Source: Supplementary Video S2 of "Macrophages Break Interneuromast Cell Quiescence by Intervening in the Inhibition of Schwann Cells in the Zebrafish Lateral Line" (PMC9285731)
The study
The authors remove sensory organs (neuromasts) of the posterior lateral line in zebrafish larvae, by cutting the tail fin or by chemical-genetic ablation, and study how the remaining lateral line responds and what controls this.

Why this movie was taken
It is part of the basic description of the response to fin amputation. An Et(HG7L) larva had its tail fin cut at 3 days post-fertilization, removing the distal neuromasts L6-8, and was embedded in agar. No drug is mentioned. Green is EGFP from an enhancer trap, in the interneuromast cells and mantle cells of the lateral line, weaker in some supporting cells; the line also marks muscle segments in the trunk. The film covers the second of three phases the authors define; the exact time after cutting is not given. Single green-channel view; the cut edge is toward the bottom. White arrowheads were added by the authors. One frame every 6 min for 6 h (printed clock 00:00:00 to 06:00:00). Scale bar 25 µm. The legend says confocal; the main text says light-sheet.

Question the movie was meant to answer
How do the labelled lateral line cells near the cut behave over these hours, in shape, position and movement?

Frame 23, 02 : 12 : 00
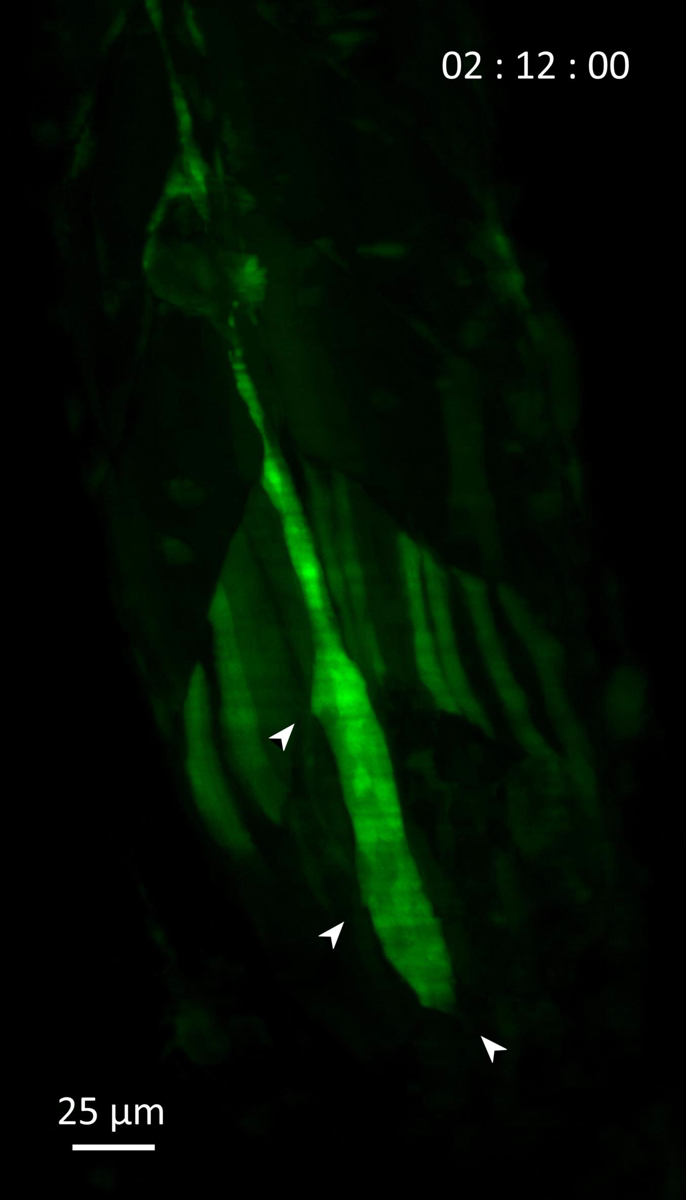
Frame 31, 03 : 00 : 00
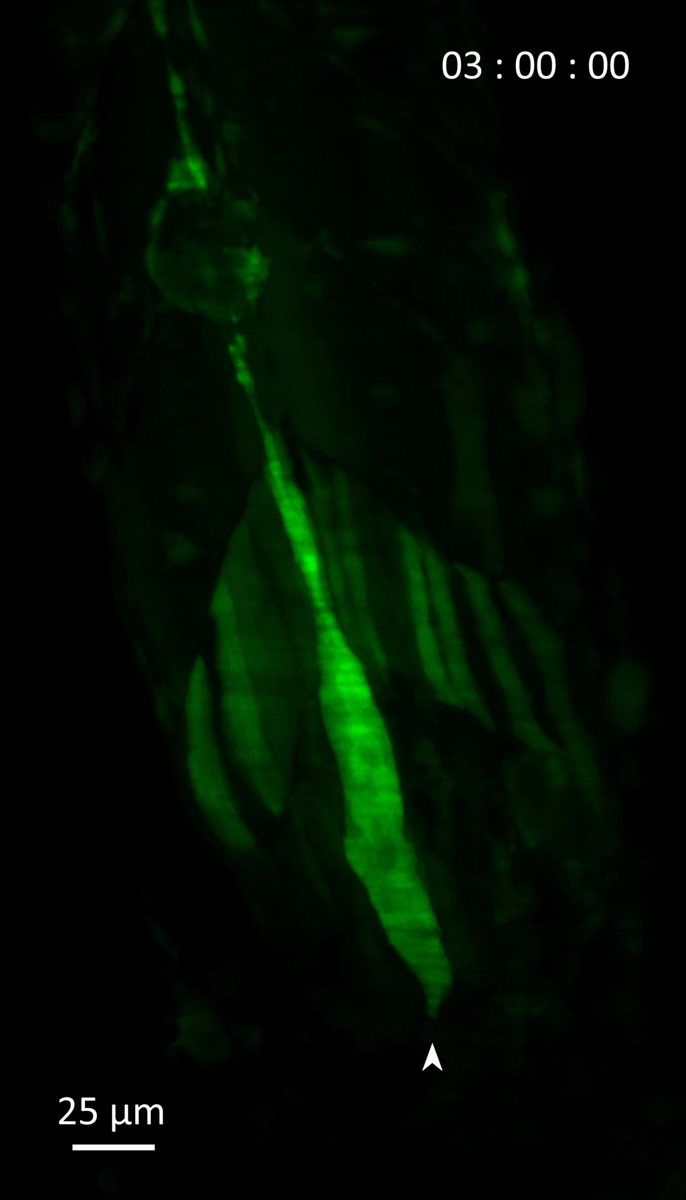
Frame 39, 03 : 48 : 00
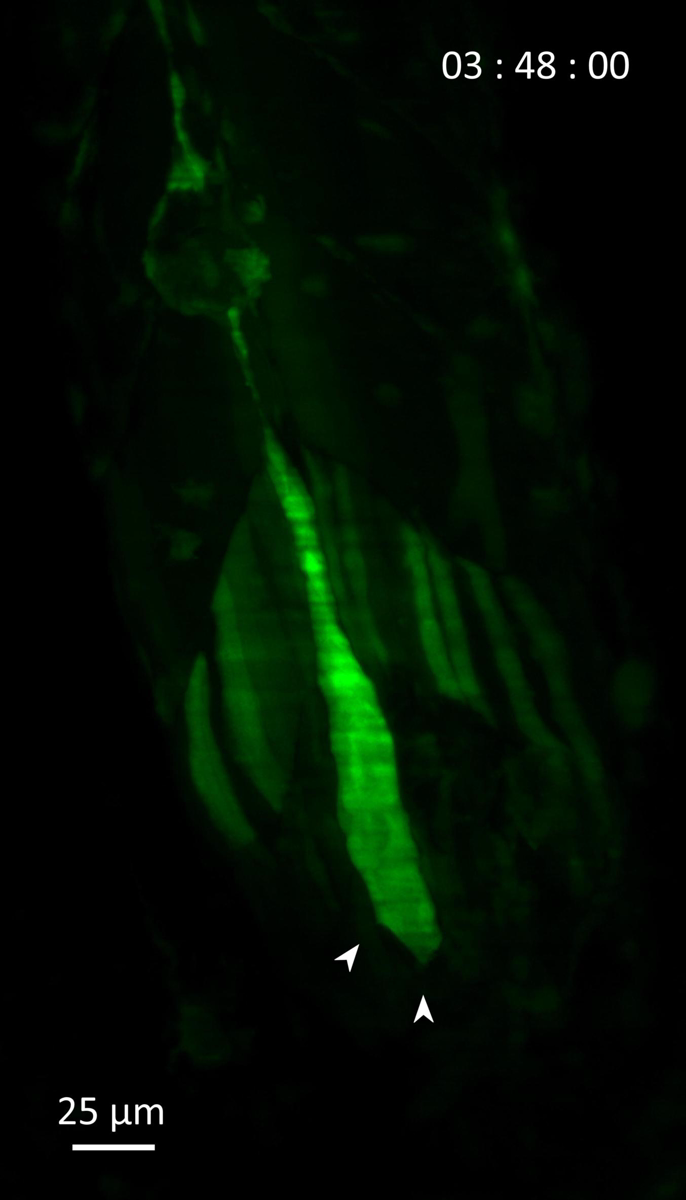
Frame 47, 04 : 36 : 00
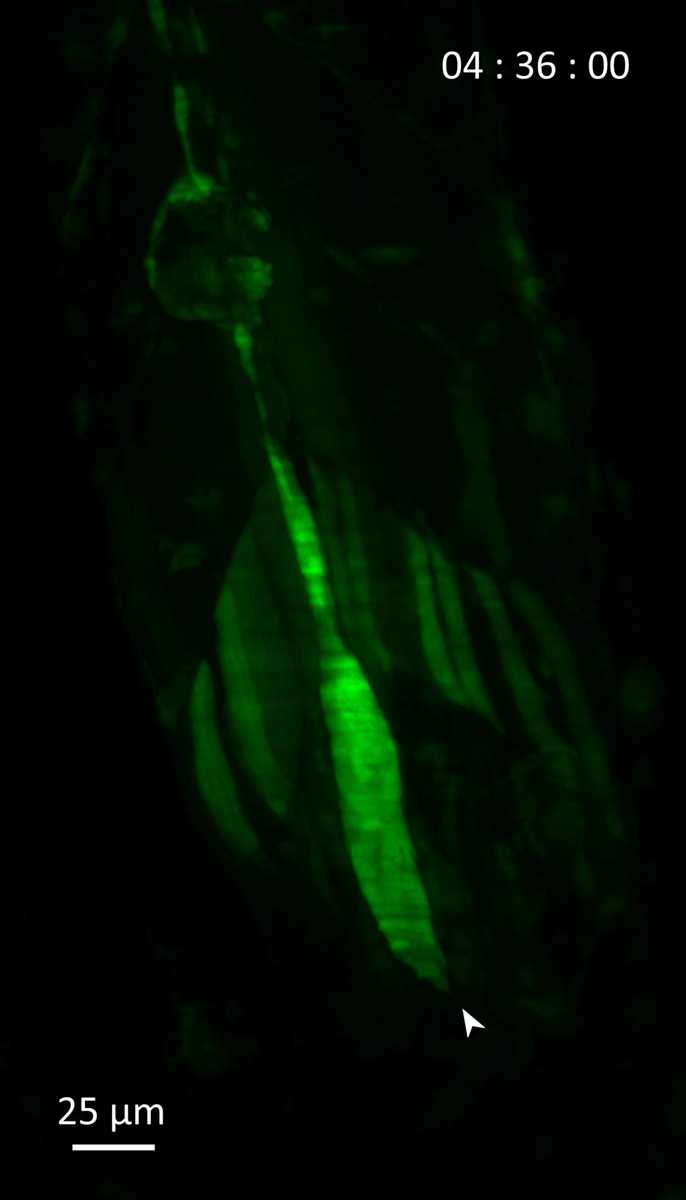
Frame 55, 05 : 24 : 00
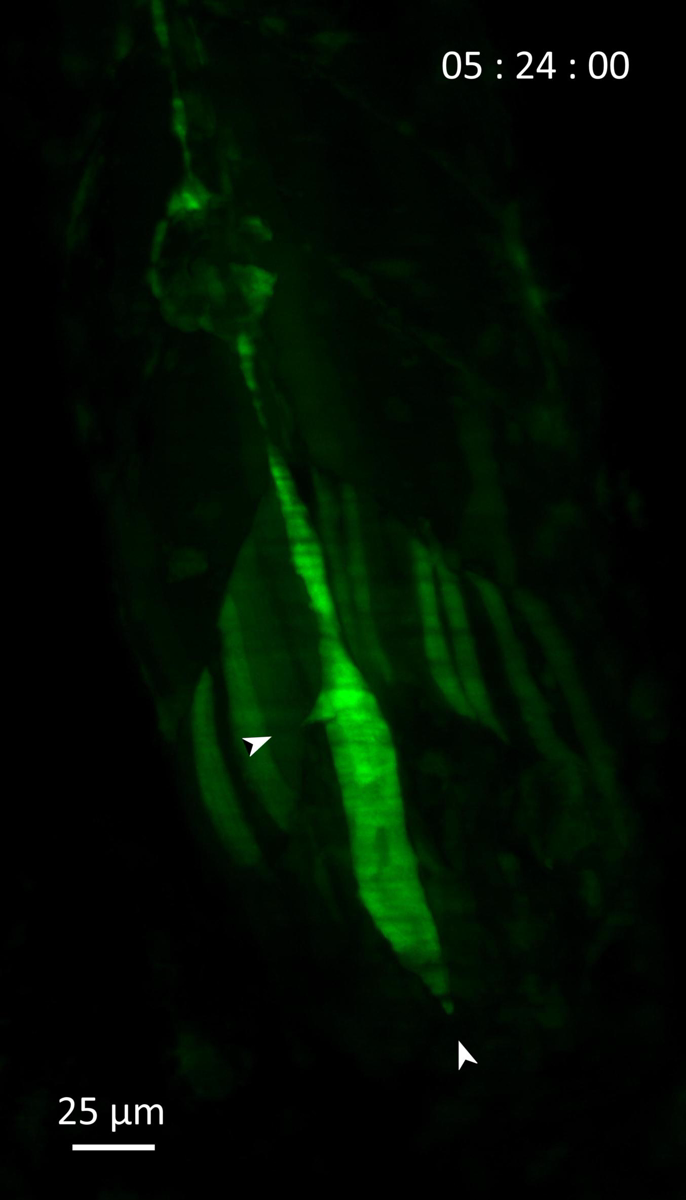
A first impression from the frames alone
The distal group loses its labelled link to the last neuromast, through a beaded intermediate. Seen: the strand is continuous at the start. It turns faint and beaded from about 132 min and is traceable as a fine beaded thread at 228-276 min. It then shows a label-free gap of about 5-6 µm at 324 min and about 11 µm at 360 min, between a stump on the mantle ring and the tapered rear of the neck. The stump, ring and muscle stay bright. The neuromast-to-muscle separation is smaller at the end than at 132 min, so passive stretch does not explain the timing well. Inference: a thin process may pearl like a membrane tether and withdraw into both ends, or one bridging cell may leave. If real, the cells near the cut become an isolated group, which could free them from neuromast- or strand-borne inhibition of proliferation. A thin unlabelled or out-of-focus link remains possible.

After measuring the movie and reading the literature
Thin link to new cell group fades
In one zebrafish larva, the glowing strand between a regrowing cell group and the nearest surviving sense organ thins, disappears for one frame, returns and shows a gap again at the end of filming, but the images cannot tell a real break from a link too thin, deep or shadowed to see.

The two tests that would decide this, full z-stacks and a membrane label, are not available. What follows concerns one strand in one larva.

After tail amputation, lateral line cells formed a bright column near the wound, tied by a thin labelled strand to L5, the last surviving neuromast. The first reader saw this strand bead, thin and part, and proposed that the column became isolated and so freed from inhibition.

The thinning is real. The strand is bright and continuous for nearly two hours, beaded from about 110-130 min and a faint thread by 216 min. At the end about 10 µm carries no visible strand. Ring and muscle stay bright, and L5 and muscle move about 1 µm closer, so bleaching and stretch do not explain it.

The loss is not one-way. At 240 min the thread is already missing over 8-11 µm and it is bridged again at 246-258 min, in an otherwise normal frame. A faint second track runs beside the final gap.

Comparison weakens the idea of isolation. On the uncut side of L5 the strand is also gapped in all 11 frames from 240 to 300 min and a thread is back at 312 min. I cannot use this as proof of living remodelling, because a neighbouring strand is interrupted at the same row: shadow or depth may be responsible. Of three other movies, none shows lasting loss; two show gaps or weak links becoming bridged, one stays joined.

My best reading is local thinning of a cell process to near the limit of detection (about 0.5), with depth or shadow as a strong rival (about 0.33) and lasting severing at about 0.12. The movement of cytoplasm or cells is inferred, not measured.

That isolation awakens the column is unsupported. The column was already large while joined. In the source paper's Figure 4, Wnt activity is up near the wound at 1 and 2 days in example larvae whose strand can still be followed, and other fixed clusters usually have a thin strand behind them.

The paper does not report the gap in what I read. Sánchez et al. showed that imposed gaps in this row rejoin and that cutting line, nerve and Schwann cells triggers a new organ. What remains new is small: one spontaneous, intermittent loss of label behind a regrowing column.

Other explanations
1. Depth or light-sheet shadow accounts for the gaps (about 0.33). For: return within 6 min; at the upstream gap a neighbouring strand is interrupted at the same row; Video 3 has blunt, striped fades; the bright column shows a dark break at frame 60; Figure 2B shows a cluster isolated in one z plane and joined in another. Against: no dark band crosses the muscle at the distal gap, muscle and L5 sharpness are steady, and thinning is gradual.
2. Lasting severing, with withdrawal into both ends (about 0.12). For: widening at 342-360 min with a stump on one side and a taper on the other; stretch excluded. Against: bridged again once (1 of 1), a faint parallel track, 0 of 3 other movies with lasting loss.
3. A bridging cell leaves or dies (about 0.05). No rounded corpse or emigrating bright cell was noticed; not tested by lineage label.
4. Bleaching or display scaling: rejected.
5. Isolation frees the column from inhibition: not supported. The column was already large while joined at 0 min. In Figure 4 the Wnt reporter is on near the wound at 1 and 2 dpa while a red strand can be followed toward the neuromast in the example larvae shown; the brightness of the thin part varies. The later effect of a break is untested.

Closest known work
Nearest: PMC4823859 (Sánchez 2016; opened in passages). Electroablation leaves a 55.8 ± 26.3 µm gap in the row of interneuromast cells, which reconnects by 24 h, and cutting line, nerve and Schwann cells together induces a new neuromast; after removal of L3-L8 the remaining cells migrate caudally, proliferate and accumulate. Same: rows of these cells can be gapped and rejoined, and cells accumulate near the end. Differs: the gap was imposed. Left as new: a spontaneous thinning and intermittent loss of label behind one regrowing column, n = 1. PMC3957165 (Lush & Piotrowski 2014; opened in passages): without Schwann cells, interneuromast cells proliferate, then migrate and cluster; no gap described in the passages read. PMC9285731, source: opened. Searches 24-26 and 31-33 gave nothing closer in the open literature.

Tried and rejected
Bleaching and gain. Bad or defocused frame 41. Stretch. Automated tracing in Video 4, and of the upper strand in a check, gave false zeros where paths jumped; replaced by viewing and a cleaner frame-by-frame upstream trace. The automated parallel-track measure was contaminated; row profiles used instead. My first view that the upstream gap proves reversible remodelling was weakened by the dark band seen in a check.

